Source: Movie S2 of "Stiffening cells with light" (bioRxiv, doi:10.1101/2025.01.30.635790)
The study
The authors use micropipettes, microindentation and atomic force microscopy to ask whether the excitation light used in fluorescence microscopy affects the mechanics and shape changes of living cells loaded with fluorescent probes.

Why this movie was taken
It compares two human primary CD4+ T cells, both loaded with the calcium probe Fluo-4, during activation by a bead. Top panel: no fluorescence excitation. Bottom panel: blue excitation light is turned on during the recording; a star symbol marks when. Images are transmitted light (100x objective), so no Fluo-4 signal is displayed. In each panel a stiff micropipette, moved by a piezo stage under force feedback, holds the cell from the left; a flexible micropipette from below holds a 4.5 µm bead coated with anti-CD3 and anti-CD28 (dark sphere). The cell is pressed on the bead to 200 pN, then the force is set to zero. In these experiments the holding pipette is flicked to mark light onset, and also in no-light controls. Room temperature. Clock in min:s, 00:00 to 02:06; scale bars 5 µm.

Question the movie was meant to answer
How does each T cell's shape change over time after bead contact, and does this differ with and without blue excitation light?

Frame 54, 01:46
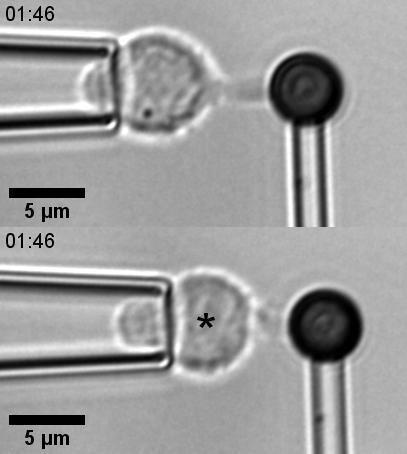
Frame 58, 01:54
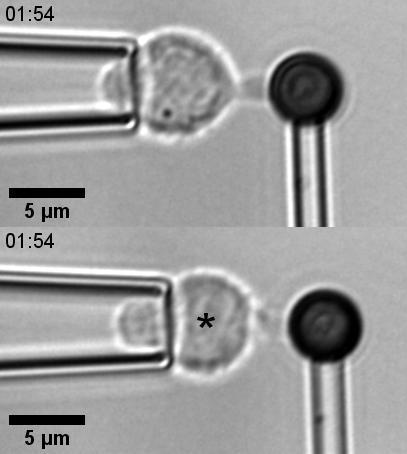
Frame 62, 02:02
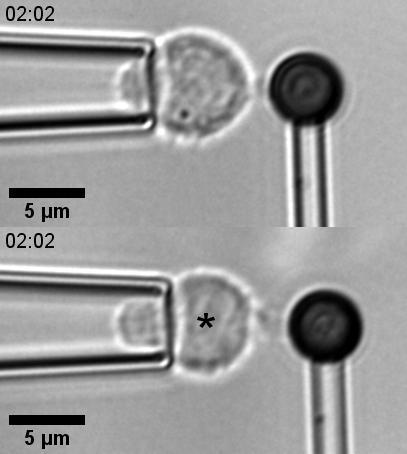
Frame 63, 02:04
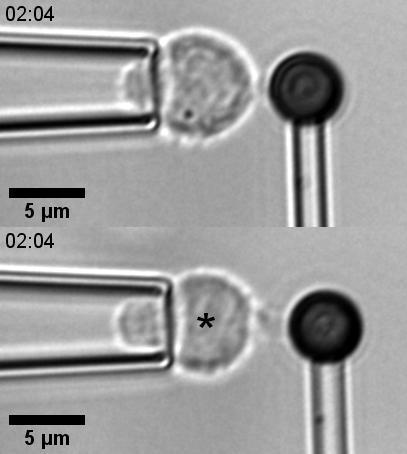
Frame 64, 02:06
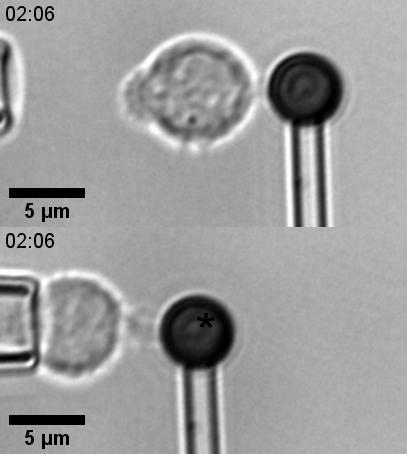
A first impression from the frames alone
The arrested protrusion tows its bead about 8.4 µm without visible stretch. Seen: the holding pipette, cell, bridge and bead all shift together, and the bridge keeps its length. The small mismatch appears as the cell slipping slightly out of its pipette, which supports real tension. Established: a membrane tether without cytoskeleton elongates easily under tens of piconewtons. Inference: if the bead's travel is bending of the flexible pipette, the load may be around 2 nN, using the earlier 200 pN push that moved the bead about 0.7 µm. The arrested link would then be a stiff, crosslinked or fixed actin structure with strong bead adhesion. A living protrusion might have yielded, but the upper cell was not loaded in the same way.

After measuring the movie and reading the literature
A light-frozen T cell drags its bead
In the single light-exposed T cell shown, pulling back the holding pipette at the end of the recording dragged the bead 8.4 micrometres through a bridge that lengthened by only about 6%, but the load on the bridge, and whether light caused its strength, were not measured.

What cannot be tested comes first. This is one light-exposed cell and one loaded frame. There is no record of the bead-pipette base or the suction, no dark protrusion of equal length under the same pull, and no actin stain. So neither the force nor a light-made strong link is established.

What is seen is clear. The lower T cell stops extending its protrusion under blue light. In the last frame the holding pipette jumps left and the cell, bridge and bead follow: the bead by 8.44 µm, the tip by 8.8 µm. The bridge is not entirely unstretched: it lengthens by about 0.13 µm, near 6%, above ten control frames. The rest of the mismatch looks like cell-body elongation more than slip.

Did the bead pipette bend, or was it carried? Its shaft tilts by 0.54°, outside all 63 earlier frames, and a synthetic test recovers such a tilt but finds none for a pure shift. The unloaded upper shaft does not tilt. This favours bending. One control was not clean: the holding-pipette face also changes apparent angle with position, by up to about 0.7°, in inconsistent directions. I put bending as main cause at about 65%.

If all travel is bending, 0.2-0.5 nN/µm gives 1.7-4.2 nN. Two facts oppose so large a load. Typical suction of 50 Pa holds only about 0.5 nN. The implied bridge modulus, about 20 kPa, far exceeds the few hundred pascals of Fluo-4 T cells after 10 s of light. Higher suction, sticking to glass, a tongue locked in the pipette, or some base movement could explain this. In Movie S1, the one lit cell keeps its tongue as a bulb after leaving the pipette, so locking is plausible, not shown.

The dark cell had retracted its protrusion, left its pipette and barely moved its bead; suction may have been released. It is no fair control. Dark T cells on anti-CD3 beads can drag a probe from its pipette (PMC3091878), so firm bonding alone is ordinary. HeLa filopodia yield by growing, but under far slower piconewton pulls (PMC6689027).

The crosslinked-actin mechanism is inference; photostiffening persisted with actin inhibitors, in endothelial cells.

The preprint reports arrest and stiffening. Fig. 2 ends before the pull, and I found no mention of it in the text passages or supplement read. What remains new is one tensile illustration of a known effect. Pulling lit and dark protrusions of equal length with suction recorded would settle it.

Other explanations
1. The bead-pipette base was moved, alone (about 12%) or together with bending (about 15%). For: suction limit, implausibly high bridge modulus, no record of the base. Against: pure translation reads 1.90° in the synthetic test, 2.41° was measured; the upper bead pipette was left alone.
2. Optical distortion produced the tilt (about 8%, then rival 1 gains). For: tip-face angle varied by up to about 0.7° with position. Against: signs differ between panels, and that edge is in contact with the cell.
3. Camera, crop or stage shift (<2%): unequal vectors.
4. Any T-cell protrusion, dark or lit, is this inextensible: not excluded; 0 dark protrusions of equal length were loaded.
5. The upper cell left its pipette because suction was released: not excluded, so the two panels are not a controlled pair.
6. Bare membrane tether: unlikely, the bridge is micrometre-thick and lengthens by only about 6%.

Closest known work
Nearest: the source preprint 10.1101/2025.01.30.635790 (passages and figures opened). Same: arrest by light, frozen cells, stiffening. Left as new: only the tensile behaviour of one arrested protrusion under an external pull.
PMC3091878 (passages opened): T cells on anti-CD3 beads in a different force probe push, then pull at 1.6 pN/s and often drag the probe out of its pipette. Same: strong bead bond and load-bearing protrusion without photostiffening. Differs: cell-generated force, no imposed pull, no light-arrest.
PMC6689027 (passages opened): HeLa filopodia on trapped beads grow for more than 10 min under slow pulling (10-20 nm/s) with 3-5 pN forces. Shows a living protrusion can yield by growing. Differs: thin filopodia, far slower pull, piconewtons; so not a direct comparison.
PMC3874004 (search opening only): photosensitizer activation changes viscosity slightly and diffusion massively; no protrusion mechanics.
Sawicka 2017, Zak 2021, Zucchetti 2021: cited by the source, not returned by searches, not read.

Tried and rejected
Camera, crop or stage shift: rejected by unequal vectors. Slow bead y-drift (about 6 px): unrelated to the jump. Motion blur: shaft edge as sharp as before, though bead and tip edges were 10-13% lower, so gross blur is unlikely. Tilt check on the 0.6 µm push: uninformative, below noise; replaced by a synthetic test, which passed. Tip-face angle as distortion control: not clean. Pure slip: lower rear of the cell moves almost with the tip, tongue off image. Creep or yield: one loaded frame only. Load on the upper protrusion: that cell is already free in frame 64.

